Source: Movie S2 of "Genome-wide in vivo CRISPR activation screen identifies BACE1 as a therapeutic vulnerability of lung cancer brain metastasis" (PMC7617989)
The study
The authors use CRISPR activation in patient-derived human lung adenocarcinoma cells to look for genes that affect spread to the brain, then test one of them, the protease BACE1, in cell and mouse assays.

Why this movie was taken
It belongs to a spheroid invasion assay, done in Matrigel according to the matching figure. The cells are CRUK0733-XCL-GLD, a patient-derived primary lung adenocarcinoma line described as non-metastatic, carrying dCas9-VP64, GFP and luciferase, here with BACE1 expression raised by CRISPR activation (BACE1-act). Movie S1 shows CRUK0733-XCL-GLD cells without the stated activation, for comparison. Single panel, greyscale transmitted-light images from an Incucyte imager; no fluorescent marker appears in the frames supplied. The printed clock runs from 0d 0h 0m to 10d 20h 39m over 43 frames, on average about 6 h apart. Scale bar 1 mm; field 4.34 x 3.25 mm.

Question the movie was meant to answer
How do the cell mass and the area around it change over time when BACE1 expression is raised, and do cells enter the surrounding matrix?

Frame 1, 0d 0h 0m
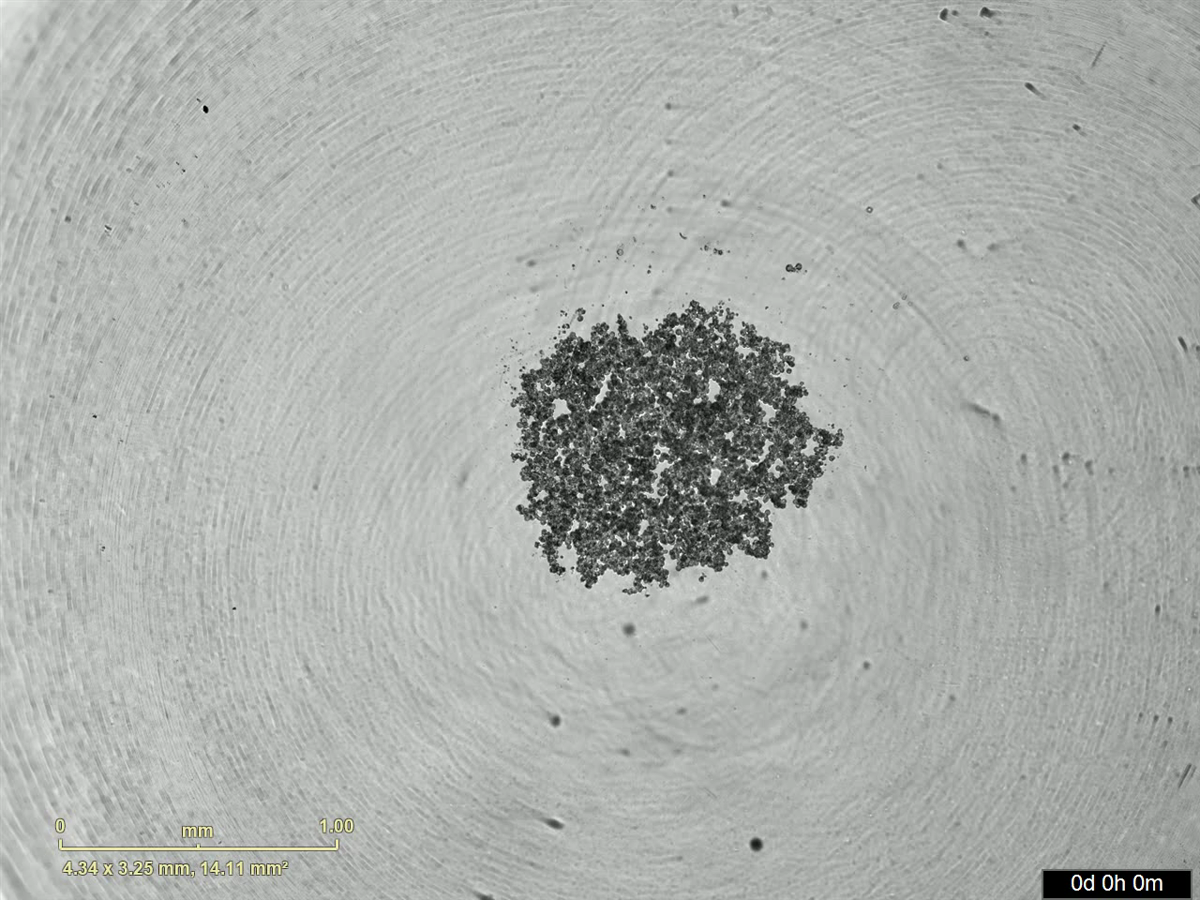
These are human lung adenocarcinoma cells, an epithelial cancer whose cells normally hold together through E-cadherin junctions. In culture, where they have little to stick to, such cells usually settle, bind one another and pull themselves by actomyosin tension into a compact spheroid. Invading the surrounding Matrigel, a gel rich in laminin and collagen IV, requires the opposite: edge cells must grip matrix through integrins, push or digest a path, and loosen from or drag along their neighbours. In this line, dCas9-VP64 drives the cells' own BACE1 gene. BACE1 is a membrane-anchored aspartyl protease that sheds the outer domains of surface proteins. APP is the best known, but in HEK and HeLa cells its candidate substrates include L1CAM, NCAM1 and several Eph receptors (PMC2793532), so any effect on invasion may come through altered adhesion or signalling rather than direct matrix digestion. The test is whether this line, described as non-metastatic, now sends out cells sooner, farther or in greater number than its unactivated counterpart in Movie S1.

At the start the cells form a loose aggregate about 1.2 mm across rather than a true spheroid. Individual rounded cells are still distinct, cell-free gaps run through the mass, and its edge is ragged, so junctions and tension have probably not yet consolidated it. No protrusions or strands extend outward; the few cells lying apart were probably left there at seeding. Transmitted light cannot show whether gel already surrounds the cells.

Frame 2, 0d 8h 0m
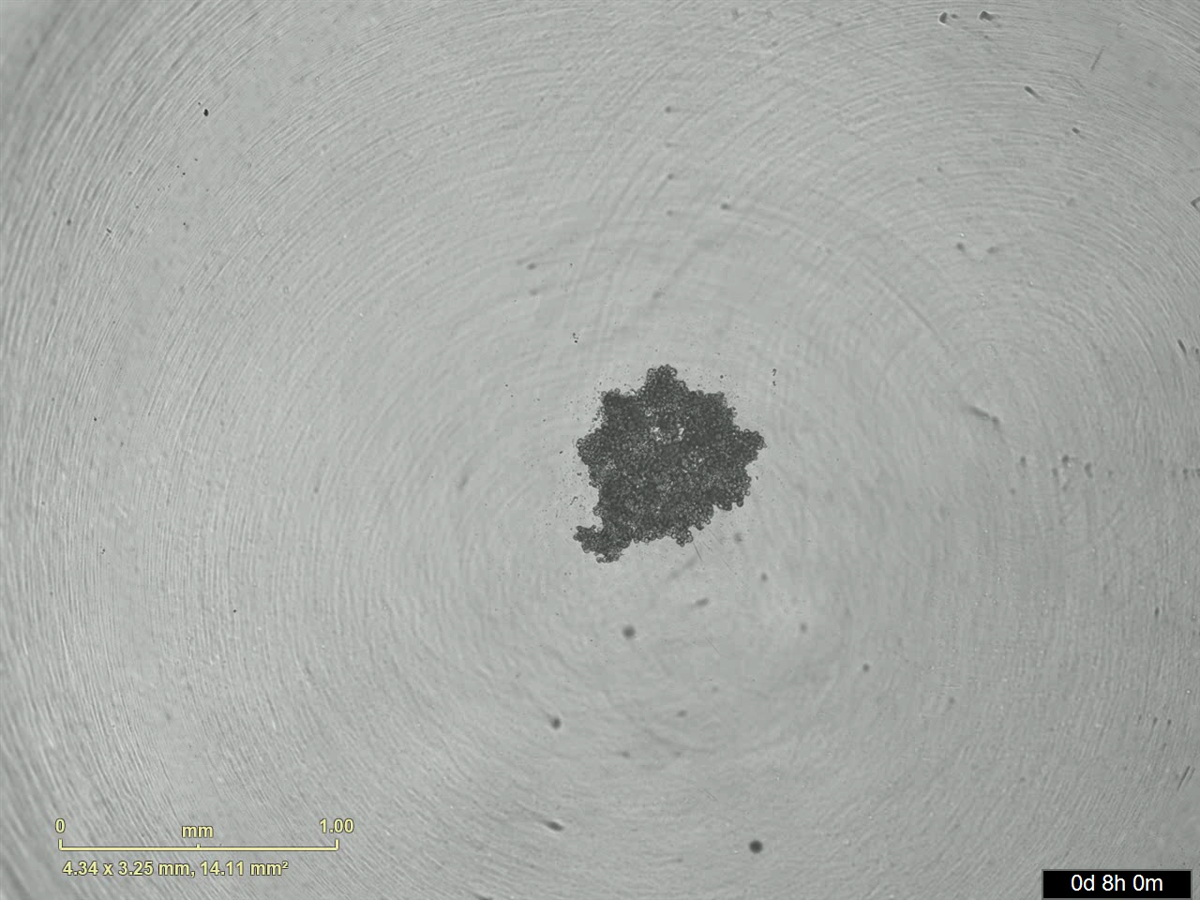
The cells are pulling themselves together into a spheroid. In 8 h the aggregate has contracted from about 1.2 to 0.7 mm across, covering roughly a third of its former area, and most of the cell-free gaps have closed. Cell loss on that scale is unlikely because little material is left behind, so the cells have probably packed more tightly and piled into a thicker mass. The likely drivers are new cadherin contacts and actomyosin tension passed from cell to cell. The unactivated cells of Movie S1, which start as a smaller aggregate, also shrink to about a third of their area in the same 8 h. Raised BACE1 has therefore neither stopped these cells from cohering nor obviously changed the pace.

Consolidation is incomplete: rounded cells remain distinguishable, a thin patch persists inside, and the edge is lobed. These lobes, including the largest at one corner, are probably clusters lagging behind the inward pull, not invasion, since the whole boundary has retreated. Such free contraction suggests that firm gel was not yet holding the cells in place.

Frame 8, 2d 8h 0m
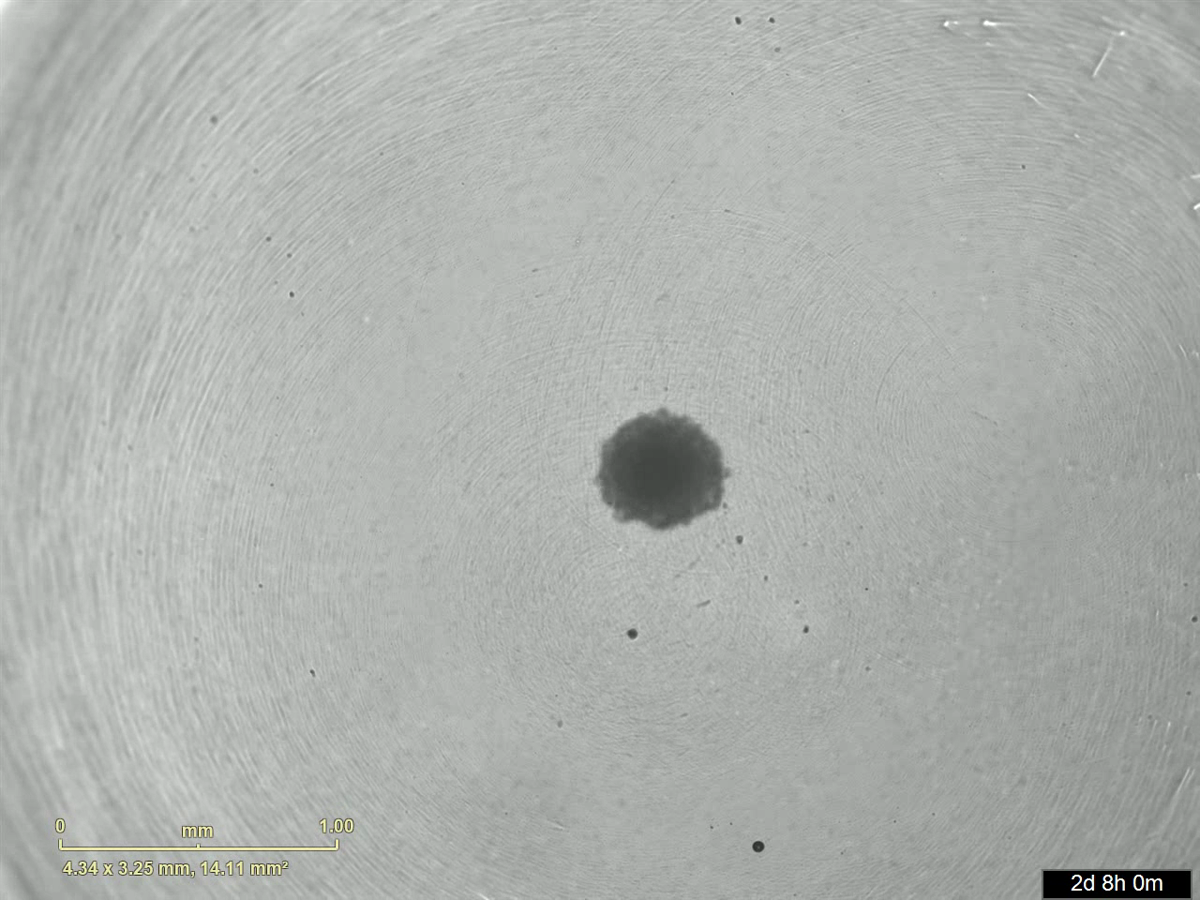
The cells have finished rounding up into a compact spheroid, in two phases. Contraction came first: by 16 h the mass had lost nearly half its projected area. Rounding followed more slowly at almost constant area, as the lagging corner lobe was drawn in over the next day, which supports reading it as a straggler rather than an invading strand. By 2 days the spheroid is nearly circular, about 0.45 mm across, and it barely changes over the final 8 h.

Cohesive cells and cortical tension probably drive this rounding, because each cell gains contacts when exposed surface is minimised. The darker centre fits a thicker, denser mass passing less light and is not evidence of necrosis; focus also shifted, so blurred cell outlines alone do not prove tighter junctions. Small knobs persist at the rim, probably rounded, less integrated cells, but no strands or single cells advance outward. Raised BACE1 therefore has not produced visible invasion yet, and whether gel is present remains unclear.

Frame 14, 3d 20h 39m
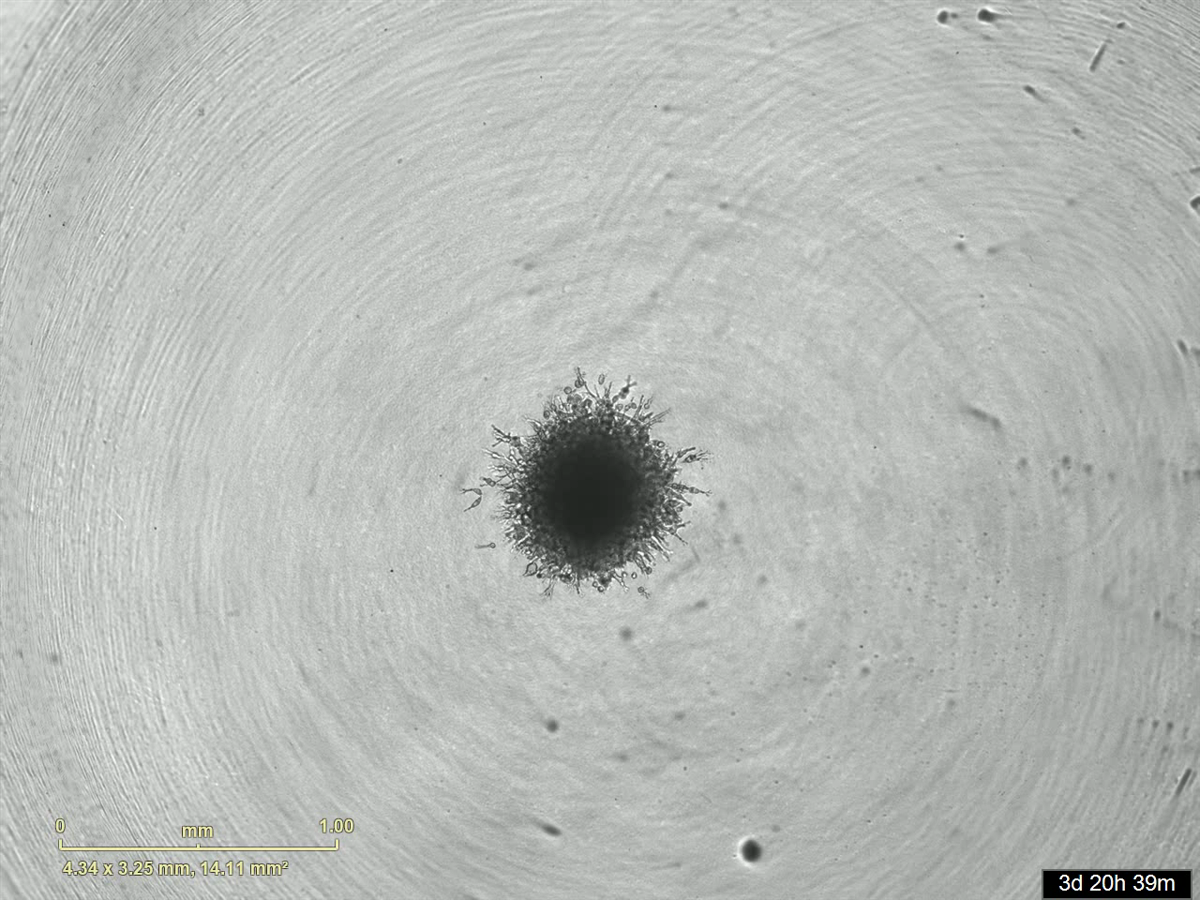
The edge cells have switched from cohering to invading. The spheroid is still smooth and compact at 2d 16h, but by 2d 20h 39m it has been displaced about 0.3 mm across the plate and the surroundings look different. The control in Movie S1 changes in the same interval, so Matrigel was probably added to the wells then. If so, the earlier lack of invasion was no test of BACE1, because there was probably no gel to enter.

Short branched spikes are first resolved at 2d 23h 58m, 3 to 8 h after the likely addition; the frame before is too defocused to exclude fine ones. They thicken into a corona by 3d 16h, and the tips now span about 0.8 mm, up from 0.45 mm, a gain of nearly 0.2 mm per side in a day. Cells probably grip laminin through integrins, extend actin-rich processes and squeeze or digest a path. Most follow one another in branching strands; a few elongated cells appear detached, suggesting loosened junctions, though links may lie out of focus. Proliferation may add cells, but growth alone would not make radial strands. The unactivated spheroid sprouts in the same interval, with fewer spikes, and already shows separate cells by 3d 8h. Starting to invade therefore does not need raised BACE1.

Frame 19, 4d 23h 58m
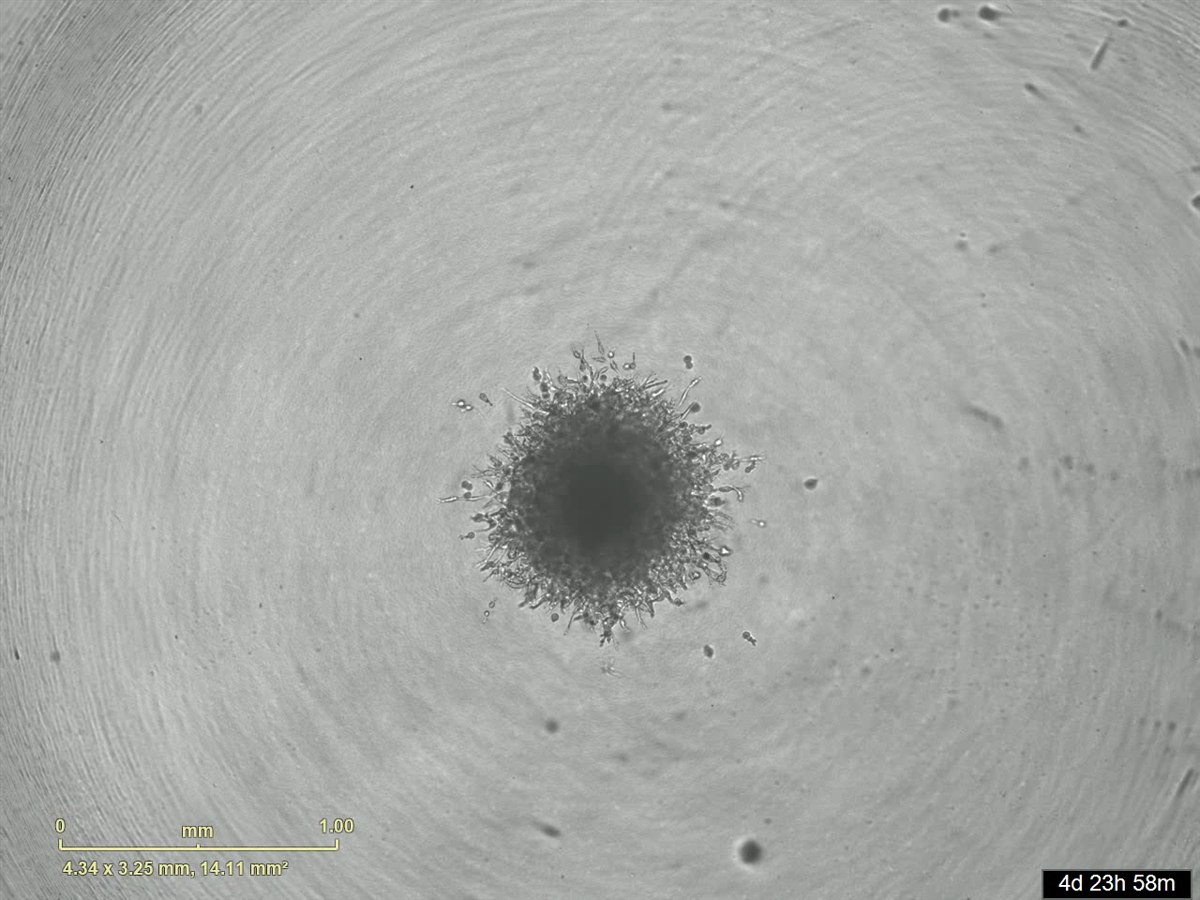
The invading cells are now leaving in two ways: most advance as a packed, strand-fringed front, while a minority break free and move alone. Over 27 h the dense zone widens from about 0.7 to 0.9 mm and the strand tips from about 0.8 to 1.0 mm, so followers are filling in behind the leaders. Proliferation probably adds cells, but the movie cannot separate division from migration.

A couple of cells stand clear of the front by 4d 0h and more do so on several sides from about 4d 8h, with gaps wide enough to strengthen the earlier hint of detachment. One, if it is the same cell throughout, travels roughly 0.3 mm in 13 h while elongated, then stalls and rounds up beside its last position. That suggests loosened cadherin contacts and traction through integrins; the rounding could be a pause, mitosis or early death. The unactivated spheroid in Movie S1 also sheds a few single cells by this time, so release is a property of the line; BACE1 shedding of adhesion proteins could at most increase it, and that is a guess.

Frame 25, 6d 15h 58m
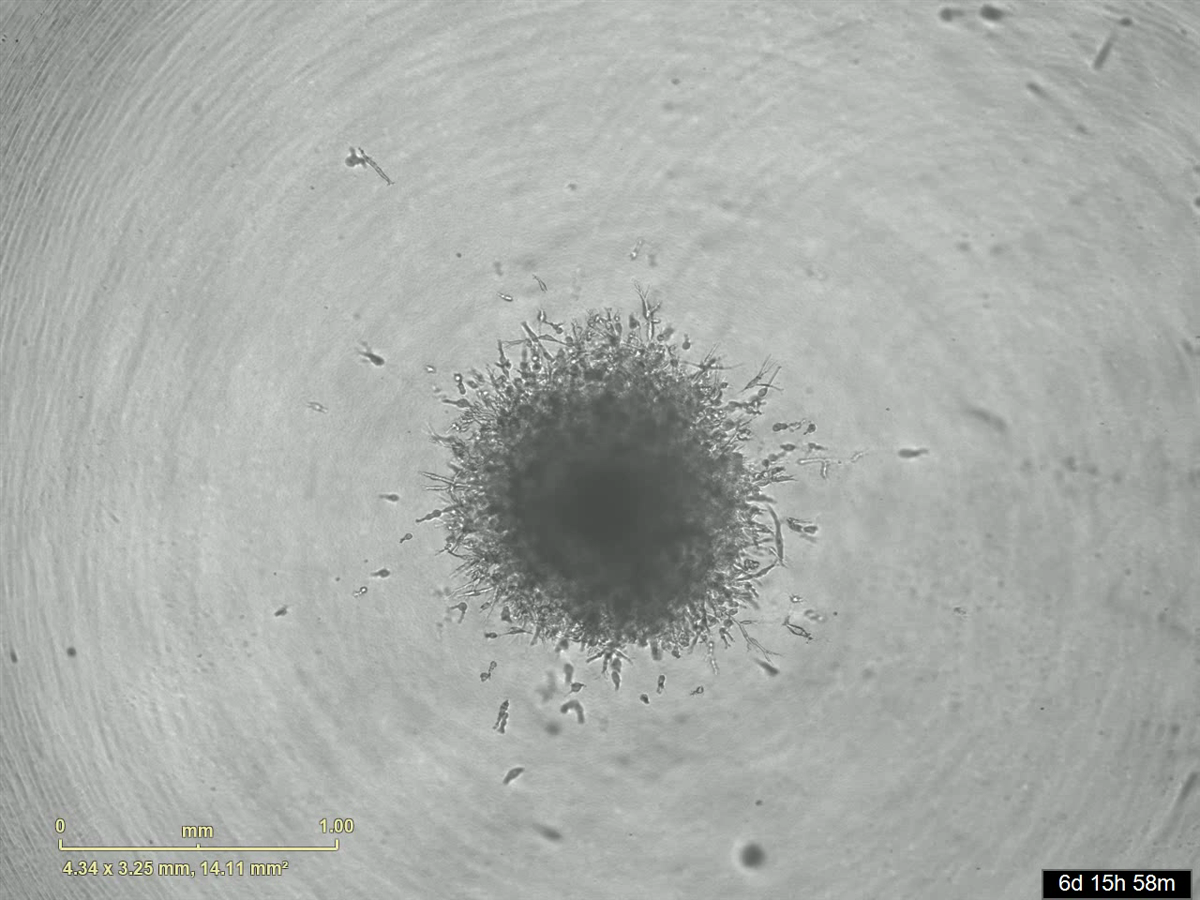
The cancer cells keep invading by the same two routes, but the lone cells now far outrun the front. Over 40 h the packed zone widens from about 0.9 to 1.15 mm and the strand tips from about 1.0 to 1.35 mm, so each side advances only about 3 to 4 µm/h, probably limited by junctions, matrix resistance and crowding, with division likely helping to fill the widening mass. Two separate cells, if tracked correctly, cover about 35 to 55 µm/h while elongated, and one reaches roughly 0.9 mm beyond the front before stalling for most of a day. Lone cells now stand on every side, so release is not confined to one sector.

Detachment may not always be final: an elongated, branched cell or small group beside the spheroid, if it is the same one throughout, moves about 0.2 mm back toward it as the front advances, and now lies along the rim. Cell contacts or tensioned matrix may have guided it. Some adhesion therefore probably persists, arguing against wholesale loss of epithelial character. In Movie S1 the unactivated front is slower, near 2.5 µm/h per side over the same hours, with fewer separate cells, but that spheroid started smaller.

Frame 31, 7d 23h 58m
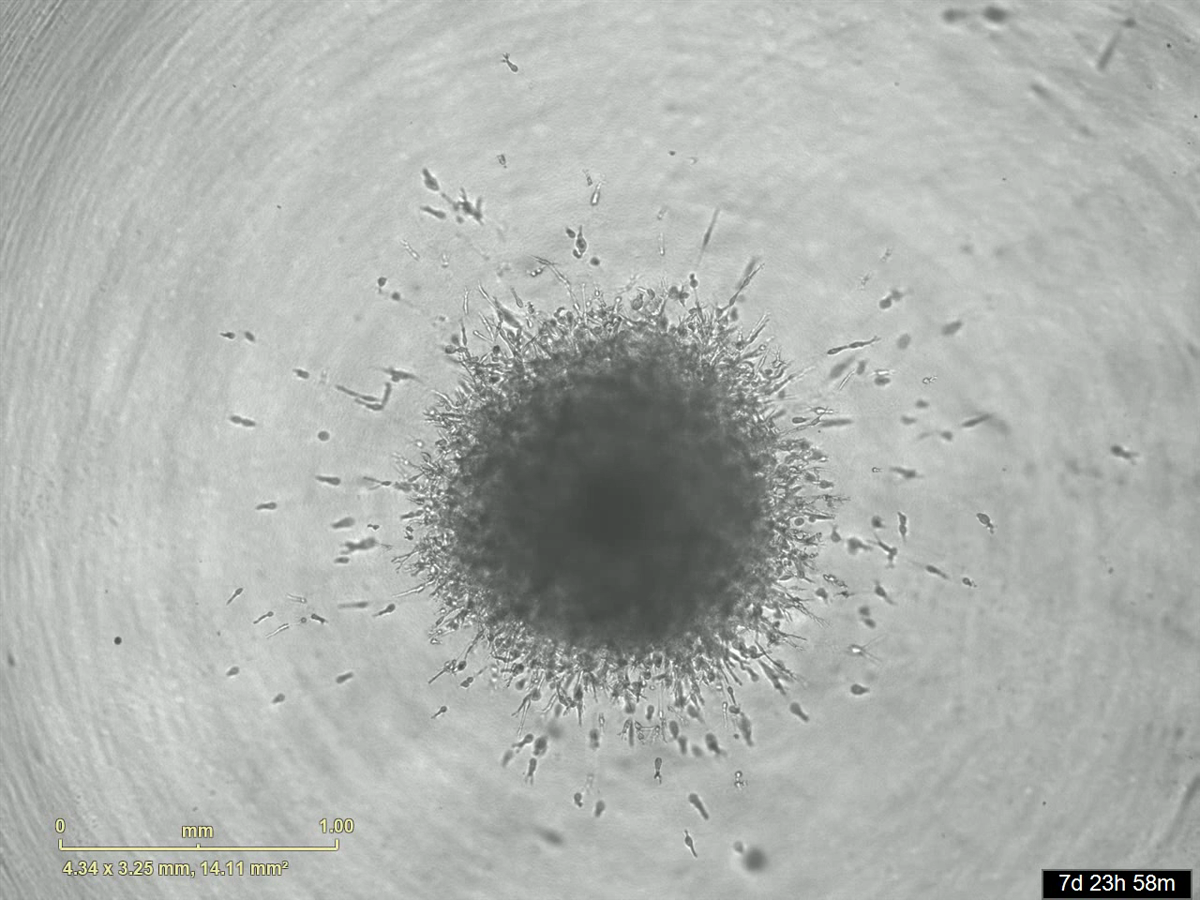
The spheroid has become a steady source of migrating cells, with individual escape now common on every side. Clearly separate cells rise about two- to threefold, from roughly 40 to 100, most obviously after about 7d 8h, and scatter up to about 1 mm beyond the front. The strand tips widen only from about 1.35 to 1.6 mm, so a longer perimeter alone cannot explain this. More frequent release, accumulation of earlier escapees and division outside the spheroid could all contribute. Many cells are elongated roughly radially, which suggests guidance by aligned, tensioned matrix or by gradients from the crowded mass. Sharp and blurred cells lie side by side, fitting spread through several depths of gel.

The main body still advances coherently at about 4 µm/h per side, while its opaque core widens from about 0.95 to 1.15 mm. Proliferation has probably thickened the mass enough to replace departing cells. One distant pair separates, then gives way to a loose group of several cells, through division, new arrivals or both. The unactivated spheroid of Movie S1 reaches the same core and front widths more than a day later, with only about 40 separate cells. Size alone therefore does not explain the extra escape, and BACE1-driven loosening of adhesion is a plausible, though unproven, reason.

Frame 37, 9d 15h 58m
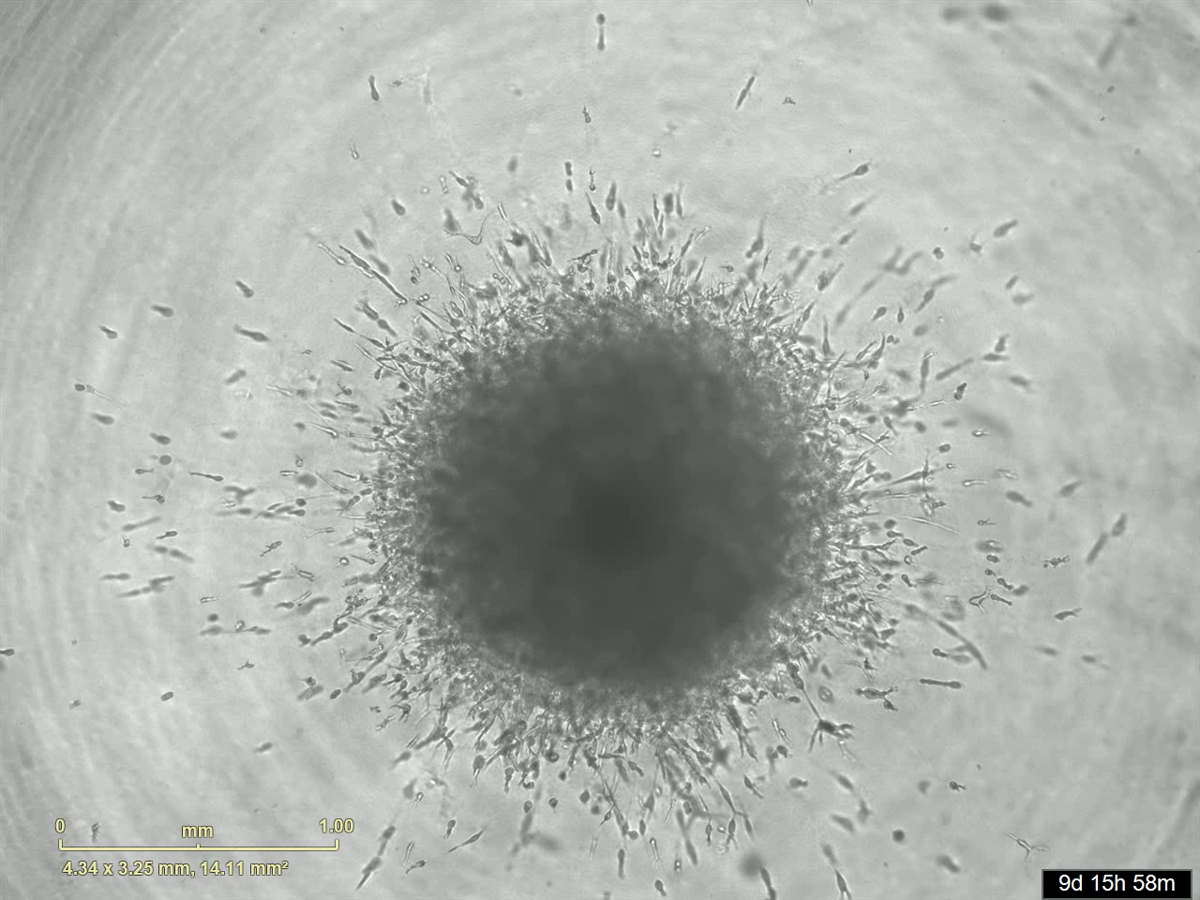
The spheroid now feeds a dispersing halo: strands and lone cells, once separated by a clear gap, grade into one another on most sides. Over 40 h separate cells rise about 1.5- to 2-fold and the strand tips widen from about 1.6 to 2.1 mm, near 6 µm/h per side, faster than before. The outermost cells remain about 1 mm beyond the front, so most of the gain is filling in behind them. The boundary between joined and free cells is therefore harder to draw, and some cells may already have left the field.

Many elongated or teardrop-shaped cells lie roughly radially, most within 30 degrees of it, and their continuing alignment supports guidance by matrix tension or gradients. In other spheroids of this size, cores often run short of oxygen and nutrients, which could favour outward movement, but nothing here shows that. The opaque core meanwhile widens from about 1.15 to 1.45 mm without visibly thinning, so division probably still outpaces escape, although spreading may contribute. The unactivated core of Movie S1 gains as much, about 0.3 mm, yet its front moves only about 4 µm/h per side and it has roughly a third as many separate cells. The difference therefore lies more in dispersal than in growth of the mass, though one smaller control spheroid cannot assign it to BACE1.

